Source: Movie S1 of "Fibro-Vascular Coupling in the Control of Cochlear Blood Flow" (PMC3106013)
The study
The authors examine fibrocytes and capillaries in the lateral wall of the guinea pig cochlea. They raise calcium in chosen fibrocytes with light, or apply sound, and follow calcium, capillary diameter and blood flow.

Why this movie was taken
It is the in vitro uncaging experiment. Isolated lateral wall tissue from the second cochlear turn of an albino guinea pig was loaded with fluo-4 AM (green, brighter when intracellular calcium rises) and a caged calcium compound, o-nitrophenyl EGTA AM, and viewed by confocal microscopy (40x) at 37°C. One panel overlays fluorescence on a DIC (transmitted light) image. Calcium is released with 405 nm laser flashes on a 5 µm spot; an arrow labelled "photolysis" marks the site. Printed numbers identify cells: 1, the targeted fibrocyte; 2, 3 and 4, pericytes; 5, an endothelial cell. Capillaries were pre-labelled with DiI; the paper does not explain the red or yellow in this overlay. No clock or scale bar is visible in the frames seen, and the frame interval is not stated.

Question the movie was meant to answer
After uncaging in one fibrocyte, what happens to fluo-4 fluorescence in that cell and in the other numbered cells, and when?

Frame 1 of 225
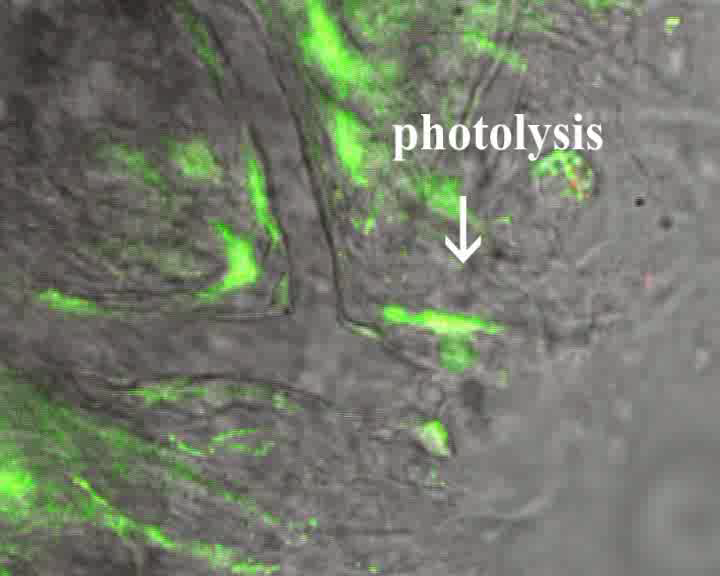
The cochlear lateral wall is a fibrocyte-rich connective tissue threaded by capillaries, whose endothelial tubes are wrapped by pericytes. In life these vessels supply a tissue with high metabolic demand: the lateral wall recycles potassium and sustains the endocochlear potential. Fibrocytes lying against the vessels could couple local activity to blood supply by signalling to pericytes, which in other tissues can alter capillary diameter. The experiment tests that link by releasing calcium inside one fibrocyte and asking whether vascular cells respond.

Here a branching capillary, its walls outlined in DIC, opens into a wide junction. The lumen shows no recognisable blood cells, as expected in an isolated piece without perfusion, so any later response cannot depend on changing blood flow. Slender fluo-4-filled cells hug the walls, probably pericytes or endothelial cells, while others lie in the surrounding matrix. The elongated cell below the photolysis arrow, stretched toward the vessel branch, is probably the targeted fibrocyte, although no cell numbers are shown yet.

Several cells are already bright, but fluo-4 brightness also reflects dye loading and cell thickness, so this does not mean their calcium is raised. I take this as the starting state; one frame cannot show whether the flash has fired.

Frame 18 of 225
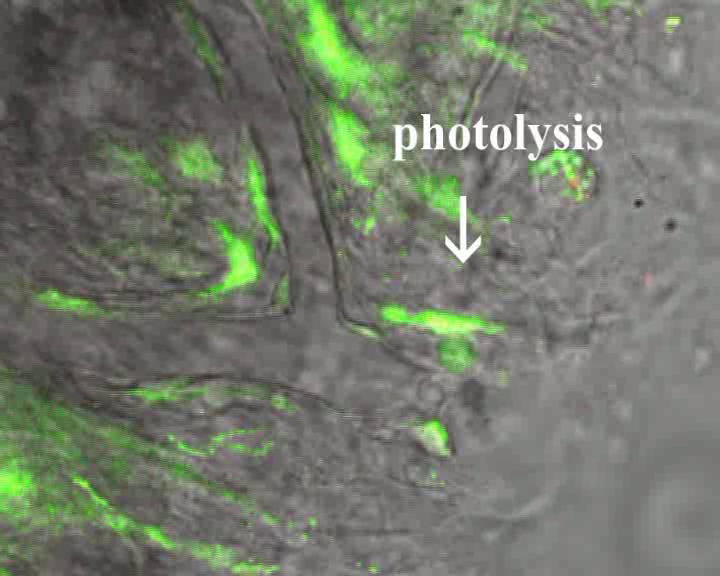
The tissue holds a steady resting state. Across these frames, neither the elongated cell under the photolysis arrow nor the slender cells along the capillary walls show a sustained rise or fall in fluo-4 beyond small flicker, and no wave of brightening passes between them. The capillary outline at the branch also keeps its width, so no contraction or dilation is visible.

This quiet stretch is useful as a baseline: there are no obvious spontaneous calcium transients that could be mistaken for a response to the flash. Most likely the caged compound still holds its calcium, while the cells' pumps and exchangers balance any slow leak into the cytosol. The arrow has been present since the start, so it marks the site rather than the moment of release. A small rise could still be missed in the brightest cells, where the display may be near saturation.

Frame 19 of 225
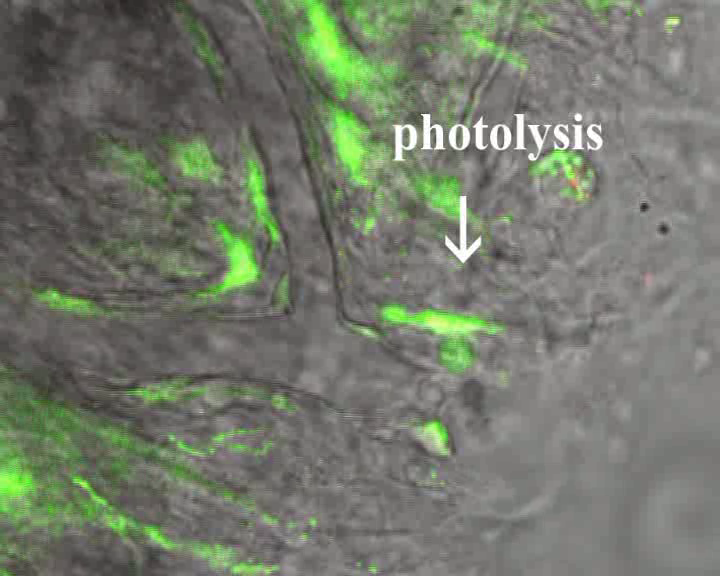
The cells remain at rest. Fluo-4 in the elongated cell below the arrow, in the rounder cell touching it and in the slender cells along the capillary walls stays within the flicker seen earlier, and the capillary keeps its width at the branch. No calcium release or vascular response is therefore detectable in this single-frame step.

The baseline simply extends by one frame. If the flash has not yet fired, this is what intact caged calcium and balanced calcium pumping would look like. A very small release, quickly buffered or hidden by near-saturated signal in the presumed target, cannot be excluded.

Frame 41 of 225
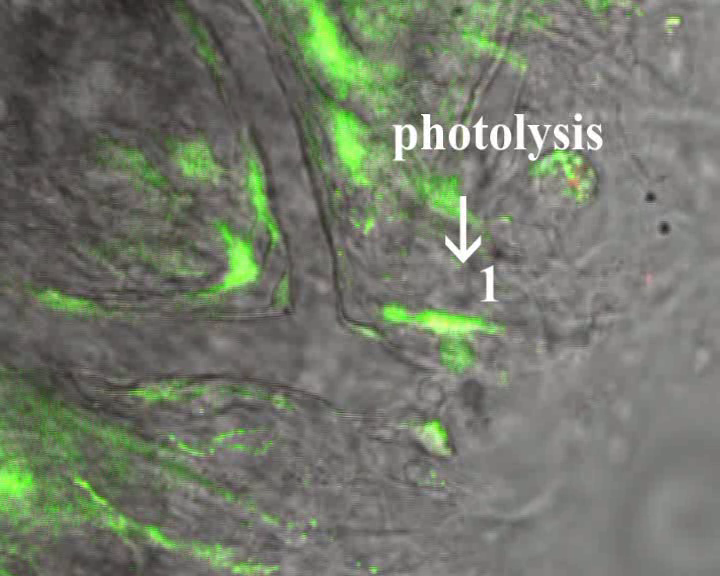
The targeted fibrocyte is now identified, but neither it nor its neighbours show a calcium response that stands out from baseline. The number 1 has appeared beside the elongated cell below the arrow, which supports the earlier guess that this is the uncaging target. Its fluo-4 signal, and that of the rounder cell touching it, stays within the earlier flicker.

The label may have been timed to the flash or to the start of cell 1's response, but that is a guess. If calcium has just been released, cell 1 may hide a modest rise because its brightest part is already near the display limit; endogenous buffers and pumps could also keep the rise small.

The slender cells along the capillary have not brightened and the vessel keeps its width, so there is no sign yet of a signal spreading from fibrocyte to vessel wall.

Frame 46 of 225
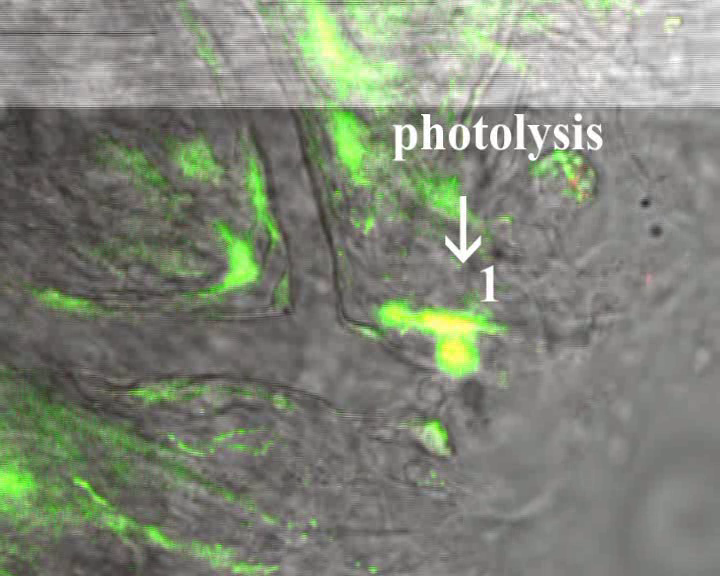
Calcium has now risen sharply in fibrocyte 1, the first clear response in the movie. Its fluo-4 signal strengthens along the whole elongated body, and the dim rounder body touching it becomes about as bright. Photolysis of o-nitrophenyl EGTA lowers its calcium affinity, so the freed ion reaches fluo-4 quickly; diffusion, and possibly release from internal stores, could carry the rise beyond the 5 µm spot. The rounder body may be part of cell 1, or a neighbour reached by the flash or by fast coupling; these frames cannot separate these.

The bright band across the top is probably stray light from the laser during scanning, so the paler cells within it are not evidence of calcium change. It suggests uncaging at about this frame, making the label at frame 41 more likely an advance cue than a sign of hidden release.

The slender cells on the capillary walls outside the band have not brightened and the branch keeps its width, so the rise is still local, with no visible spread to the vessel.

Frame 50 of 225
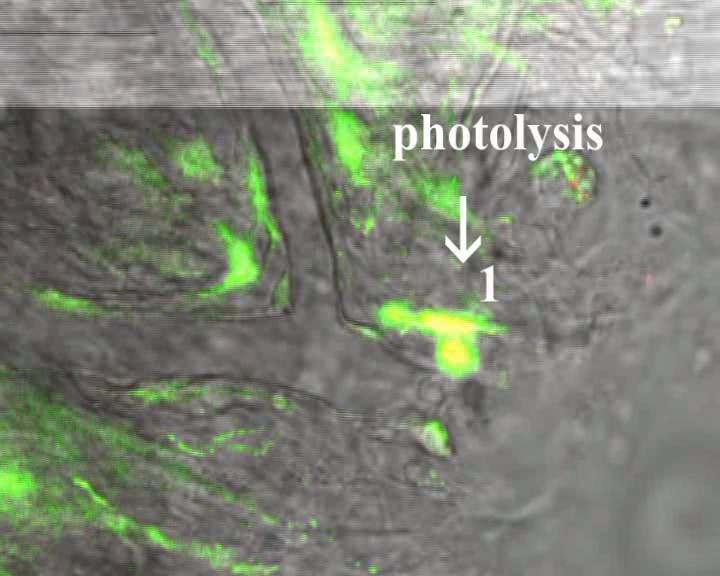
Nothing measurable happens in the tissue over this interval: fibrocyte 1 and the rounder body touching it stay as bright as before, the slender cells on the capillary walls stay at baseline, and the vessel keeps its width.

This should not be read as a calcium plateau. The laser-light band keeps exactly the same edge and texture, which a fresh scan would be unlikely to reproduce, so one acquired image is probably being held across several movie frames. The steady fluo-4 signal therefore cannot tell us whether calcium is still being released, is held up by stores or entry, or is already being pumped out. Likewise, the unresponsive vascular cells add no new evidence of delay. By the same reasoning, the earlier baseline may contain fewer independent time points than its frame count suggests.

The evidence still stops at a rise confined to fibrocyte 1 and its attached body; the next new scan will be the first real test of spread to the vessel.

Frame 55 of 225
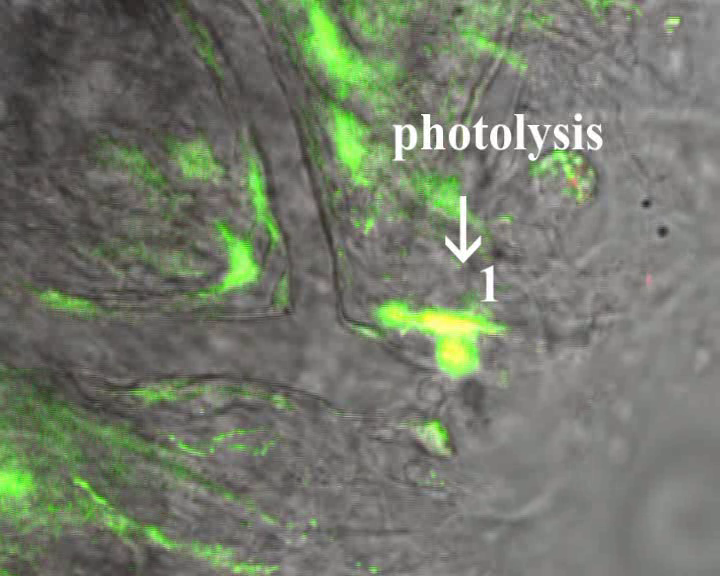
Fibrocyte 1 is holding its calcium high after the flash. The laser-light band has gone, so this is a new scan, and fluo-4 is still strong along the elongated cell and in the rounder body touching it. The bright core of the rounder body looks slightly smaller, but the difference is too slight to call recovery. Calcium removal has therefore not yet visibly overtaken the load. Slow pumping, continued release from stores or further flashes could all explain this, and near-saturated signal could hide an early decline.

The cells that looked paler inside the band have returned to their earlier appearance, which supports stray light rather than a calcium change there.

The slender cells along the capillary walls remain near baseline, including those at the branch closest to fibrocyte 1, and the vessel keeps its width. This is the first independent test of spread since the rise, and it shows none: any signal to the vessel is either slower than this interval or still too weak to detect.

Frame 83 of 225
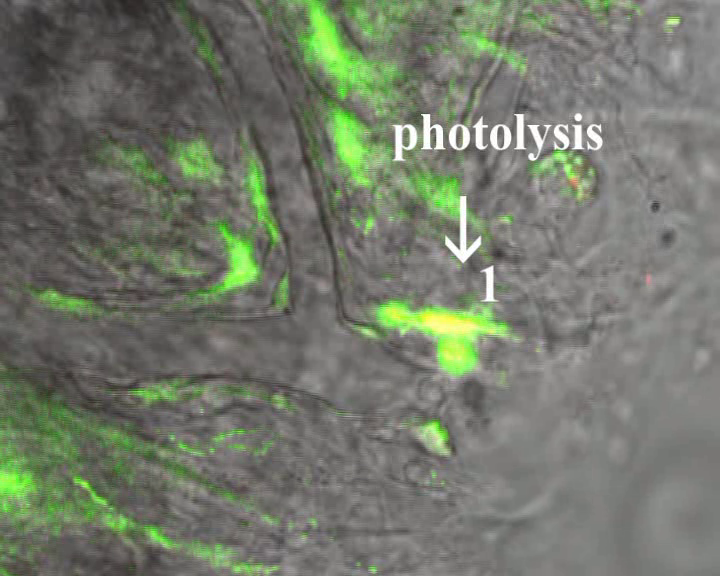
Calcium handling is now diverging between parts of fibrocyte 1. The vessel-facing end, lit strongly by the first scan after the flash, holds almost level. The opposite tip, pointing away from the capillary, keeps brightening over the next scans and then levels off, so calcium is filling the cell in the direction away from the vessel. The core of the rounder body meanwhile dims steadily, so the slight shrinkage noted at frame 55 was probably the start of a real decline.

Diffusion along the thin tip, or amplification by its stores, could explain the late filling, while the rounder body's pumps and buffers begin to clear its load. Such opposite trends suggest two cells, or two poorly mixed compartments of one cell. The tissue image does not shift, which argues against sideways movement; the unexplained second signal in the overlay could still contribute.

The slender cells on the capillary walls show no clear rise, including the one at the branch corner beside fibrocyte 1. The cell in the opposite branch corner is slightly brighter in the newest scan, but by too little to call a response, and the vessel keeps its width. Transmission to vascular cells is not yet convincing.

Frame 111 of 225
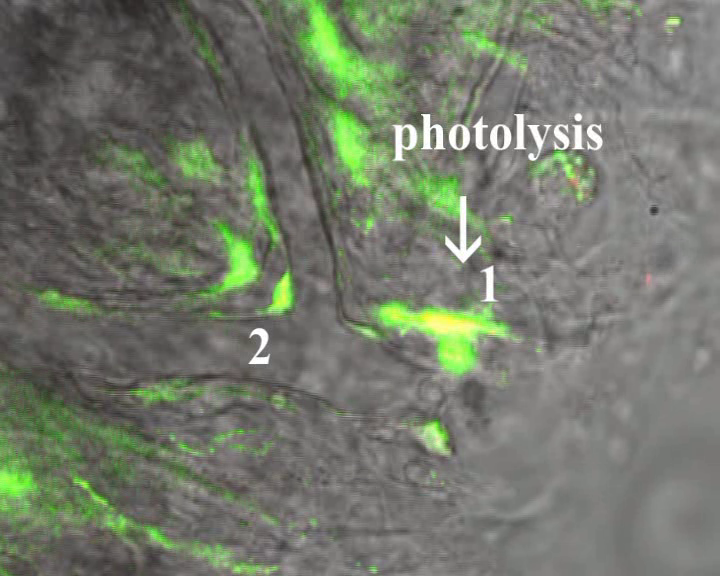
Calcium has now risen in a vascular cell: pericyte 2, which sits in the branch corner across the lumen from fibrocyte 1. Its fluo-4 first edges up around frame 82, is more clearly raised by 91, climbs steeply at 100 and is stronger again at 109. In that last scan a thin strand along the adjoining wall also lights, perhaps one of its processes. A slow foot before a steep climb is what a gradually arriving stimulus that triggers store release would give, though this is a guess. The number 2 appears at 90, before the clear rise.

The delay after uncaging, and the unchanged signal in neighbouring cells, argue against direct laser release or a focus shift. Fibrocyte 1 probably signals onward, by a diffusible messenger such as ATP or through gap junctions along the vessel wall. The slender cell at the nearer corner shows no clear rise, so distance alone does not decide who responds; receptors or coupling may.

Fibrocyte 1 remains high along its body and at its vessel-facing end, while the rounder body keeps dimming slightly. The capillary keeps its width, so pericyte calcium has not yet produced visible contraction or dilation.

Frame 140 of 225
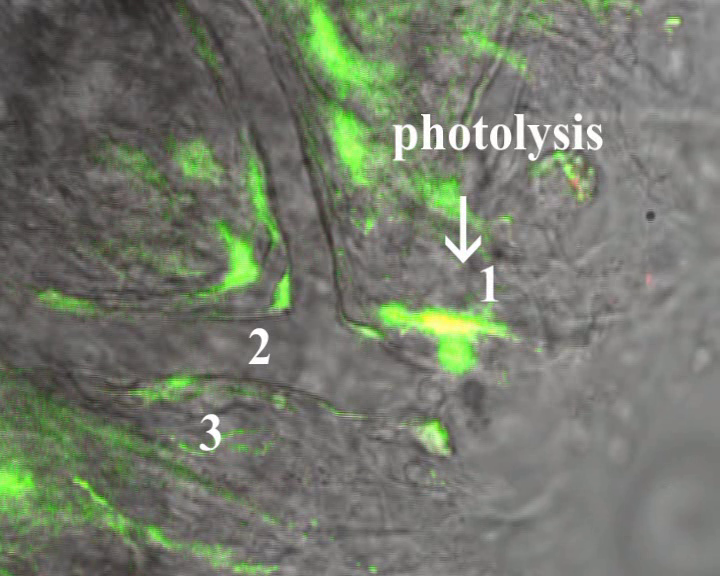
Calcium has now reached a second pericyte while the first begins to recover. Pericyte 3, on the opposite capillary wall and farther from fibrocyte 1, is still quiet at frame 116, brightens in a single step at 118, then loses about a quarter of its rise by 140. In that same step pericyte 2 dims and its lit area shrinks. The thin strand beside it fades too, supporting the guess that it is one of its processes. A faint glow also appears over the lumen beside pericyte 3, perhaps an out-of-focus process.

The order 1, then 2, then 3 fits a signal travelling outward, either a diffusing messenger such as ATP or a relay between vascular cells; timing alone cannot separate these. Pericyte pumps are probably starting to clear each rise, but pericyte 2 still keeps more than half of its gain. Fibrocyte 1 stays bright throughout, so the pericyte responses do not simply mirror its calcium.

The slender cell at the nearer corner brightens slightly from 118, and the thin wall opposite it from about 127. Both changes are small, perhaps early or weak responses. The capillary keeps its width, so two pericyte responses have produced no visible contraction or dilation.

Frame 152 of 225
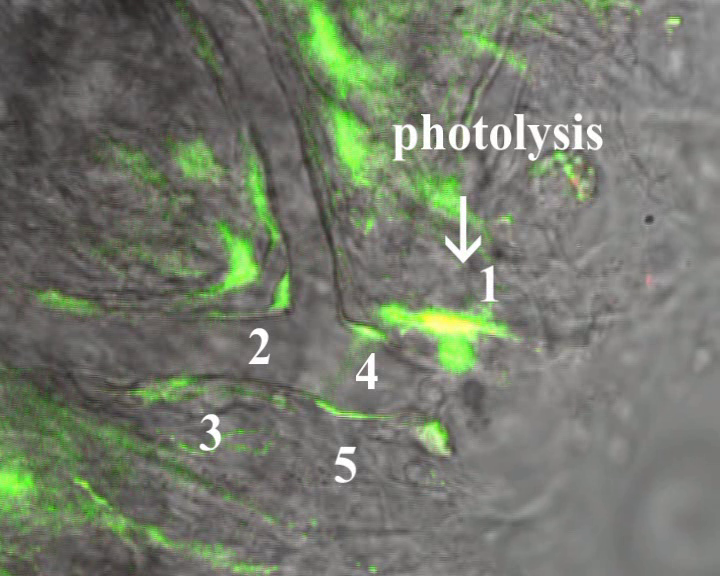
Calcium now rises steeply together in pericyte 4, the nearer-corner cell, and endothelial cell 5 on the opposite wall. Both had crept slightly above baseline over the preceding scans, pericyte 4 first, but the large step comes in one scan at frame 145, so the order of their main responses cannot be resolved. They then look unchanged to 152, which is one held scan rather than a plateau.

A faint fluo-4 haze appears across the lumen between them at the same step. It may be an out-of-focus pericyte process or endothelial sheet wrapping the tube. In other capillaries endothelial cells and pericytes can be coupled by gap junctions (PMC8861442), so contact there could offer a route, but a shared diffusible messenger could also trigger both cells.

Pericyte 4 lies closest to fibrocyte 1 yet its main response follows 2 and 3, so my earlier picture of a signal simply travelling outward no longer holds. Differences in receptors, coupling or threshold, or a relay along the vessel wall, fit better. The strand beside pericyte 2 lights again in this scan although that cell's body keeps dimming. Pericyte 3 fades further, fibrocyte 1 stays bright, and the capillary still keeps its width.

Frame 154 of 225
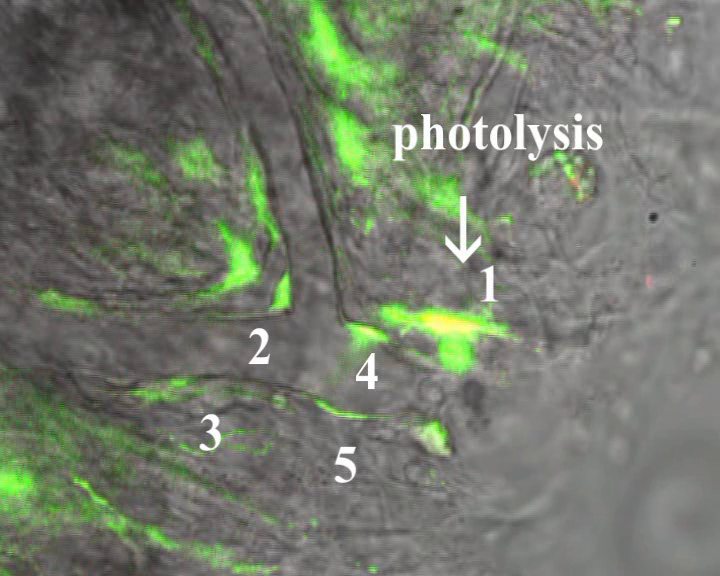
Pericyte 4's calcium is still climbing, while endothelial cell 5 has passed its peak. In this new scan, fluo-4 in pericyte 4 is brighter and fills more of the cell at the branch corner. Cell 5 is weaker, most clearly toward its thin far end, so the two cells rose together but now differ. Pericyte 4 probably has a larger store release or continued calcium entry, while cell 5 may already be clearing its load.

The haze has strengthened most beside pericyte 4 and fades across the lumen. That favours an out-of-focus process of this pericyte wrapping the tube over a shared endothelial sheet, though it does not show that the process contacts cell 5. A strand along the wall from pericyte 4 toward fibrocyte 1's rounder body more than doubles its signal, well beyond flicker. It is probably another process of pericyte 4 or a thin wall cell responding with it.

Pericyte 2's body brightens again slightly, a small rebound on its declining signal, while the strand beside it fades. Pericyte 3 keeps fading and fibrocyte 1 stays bright. The capillary keeps its width, so even this stronger pericyte signal has produced no visible contraction or dilation yet.

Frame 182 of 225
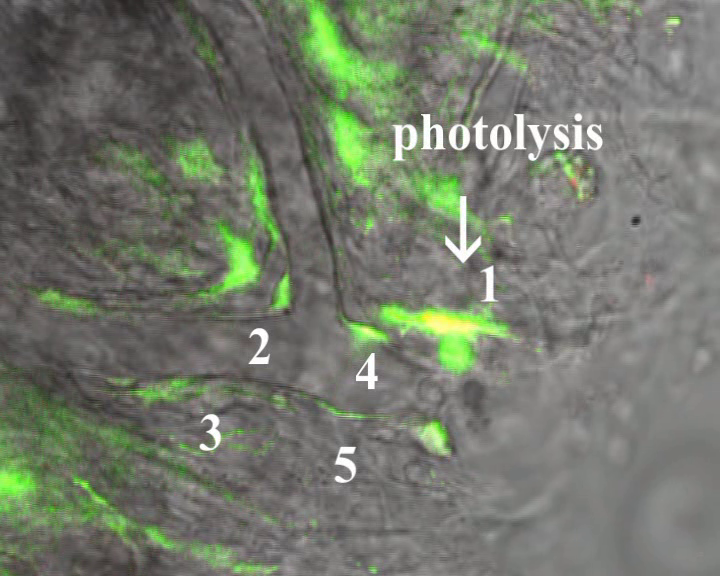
Pericyte 4 and endothelial cell 5 are now clearing their calcium, but only partly, and calcium has risen at a new place on the vessel. Pericyte 4's body stays at its peak to about frame 171 and only then starts to fall. The haze beside it goes sooner, its lumen-crossing part weakening from 163 and nearly gone by 182. Cell 5 dims throughout to a thin line along the wall, keeping less than half of its rise. The tissue does not shift and most nearby unnumbered cells keep their brightness, which argues against drift or bleaching.

Thin processes may clear calcium faster than the body, having more membrane per volume, but their weak signal would also vanish first. The wall strand toward fibrocyte 1's rounder body has faded too, so its rise was brief.

At frame 172 an unnumbered thin patch on pericyte 3's wall, farther from fibrocyte 1, brightens several-fold, then begins to fade by 182. It may be another vascular cell or a pericyte 3 process responding late. Pericyte 3's body shows no matching rise. Pericyte 2's small rebound lasts to 171, then ends.

Fibrocyte 1 remains bright, so its high calcium does not keep these vascular responses at their peak. Its messenger output may be brief, or receptors may desensitise. The capillary keeps its width.

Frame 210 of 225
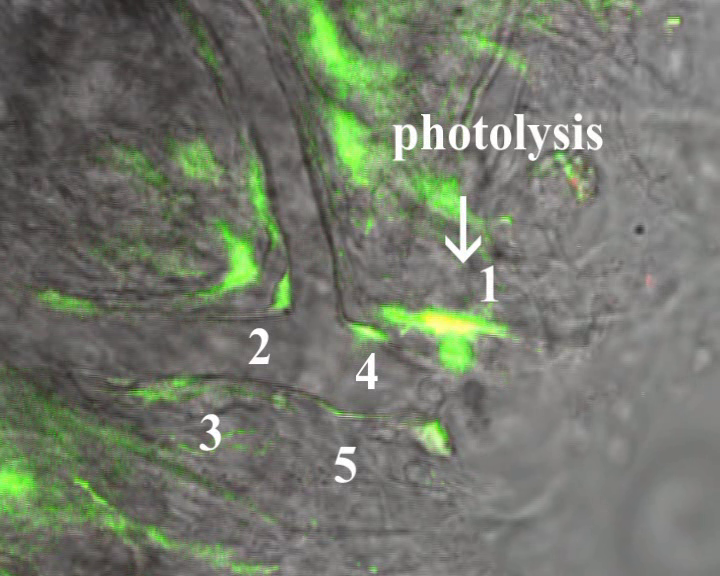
The vascular cells clear their calcium more slowly now and have not returned to rest. Pericyte 4 keeps losing fluo-4, mostly by about frame 190 as the haze at its lumen-facing edge thins, then more gradually. Its narrow body at the branch corner is still far brighter than before its response. Endothelial cell 5 stays a thin line holding roughly a third of its rise. Removal by pumps and exchangers probably comes close to balancing residual entry or leak, although dye brightness alone cannot show the true calcium level.

Pericytes 2 and 3 brighten again slightly together at frame 199, and by 210 pericyte 3 is falling back. These bumps are small beside their first responses. They could be weak repeat signals or a slight change in local focus. The late patch beyond pericyte 3 fades gradually without disappearing.

Fibrocyte 1's core remains bright, while its vessel-facing end and rounder body decline slowly. Lasting entry or store release could hold the core up, but so could laser damage that lets calcium leak in; near-saturated signal might also hide a slow fall. Whatever sustains it, this prolonged signal evokes no second response of the original size. The capillary keeps its width, with no delayed constriction or dilation visible so far.

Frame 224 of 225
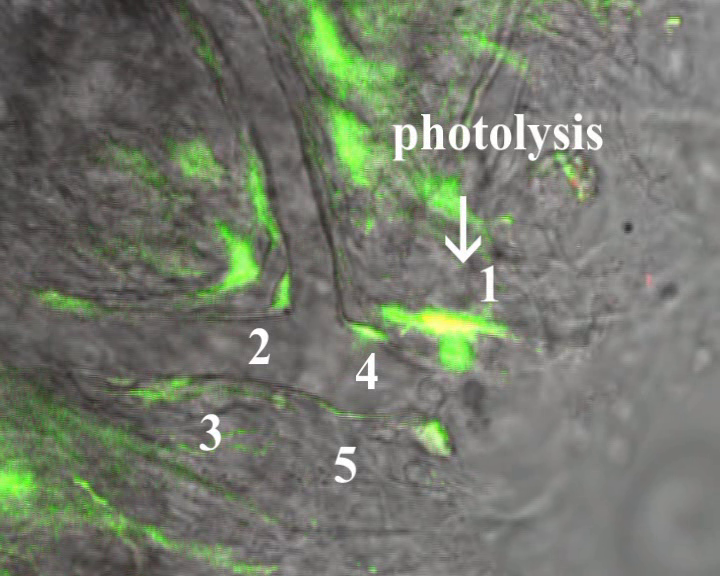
The vascular cells end the movie only partly recovered. Pericyte 2's small late bump subsides and pericyte 4 loses a little more fluo-4, while pericyte 3 and endothelial cell 5 change little. All four remain brighter than at the start, pericytes 2 and 4 most clearly, and no large second wave appears. A drifting particle beyond the tissue edge shows these are fresh scans, so the slow tail is not a held image. Continued calcium entry or weak extrusion could keep the cells raised, and local messenger may still be present.

Fibrocyte 1 still shows strong fluo-4, steady over this short interval. Continued calcium entry or laser injury remain possible causes, and near-saturation still hides small changes. The vascular cells each gave one large response that then waned while their trigger stayed high, which fits a brief messenger release or receptor desensitisation. ATP and gap-junction relay cannot be separated here without blockers.

The capillary ends at its starting width. In the living cochlea, lateral wall capillaries dilate during moderate sound, with pericyte signalling involved (PMC7280509). Here pericyte calcium may have been too weak or brief to move the wall, endothelial signals may have opposed it, or this unpressurised vessel may have little tone from which to dilate.

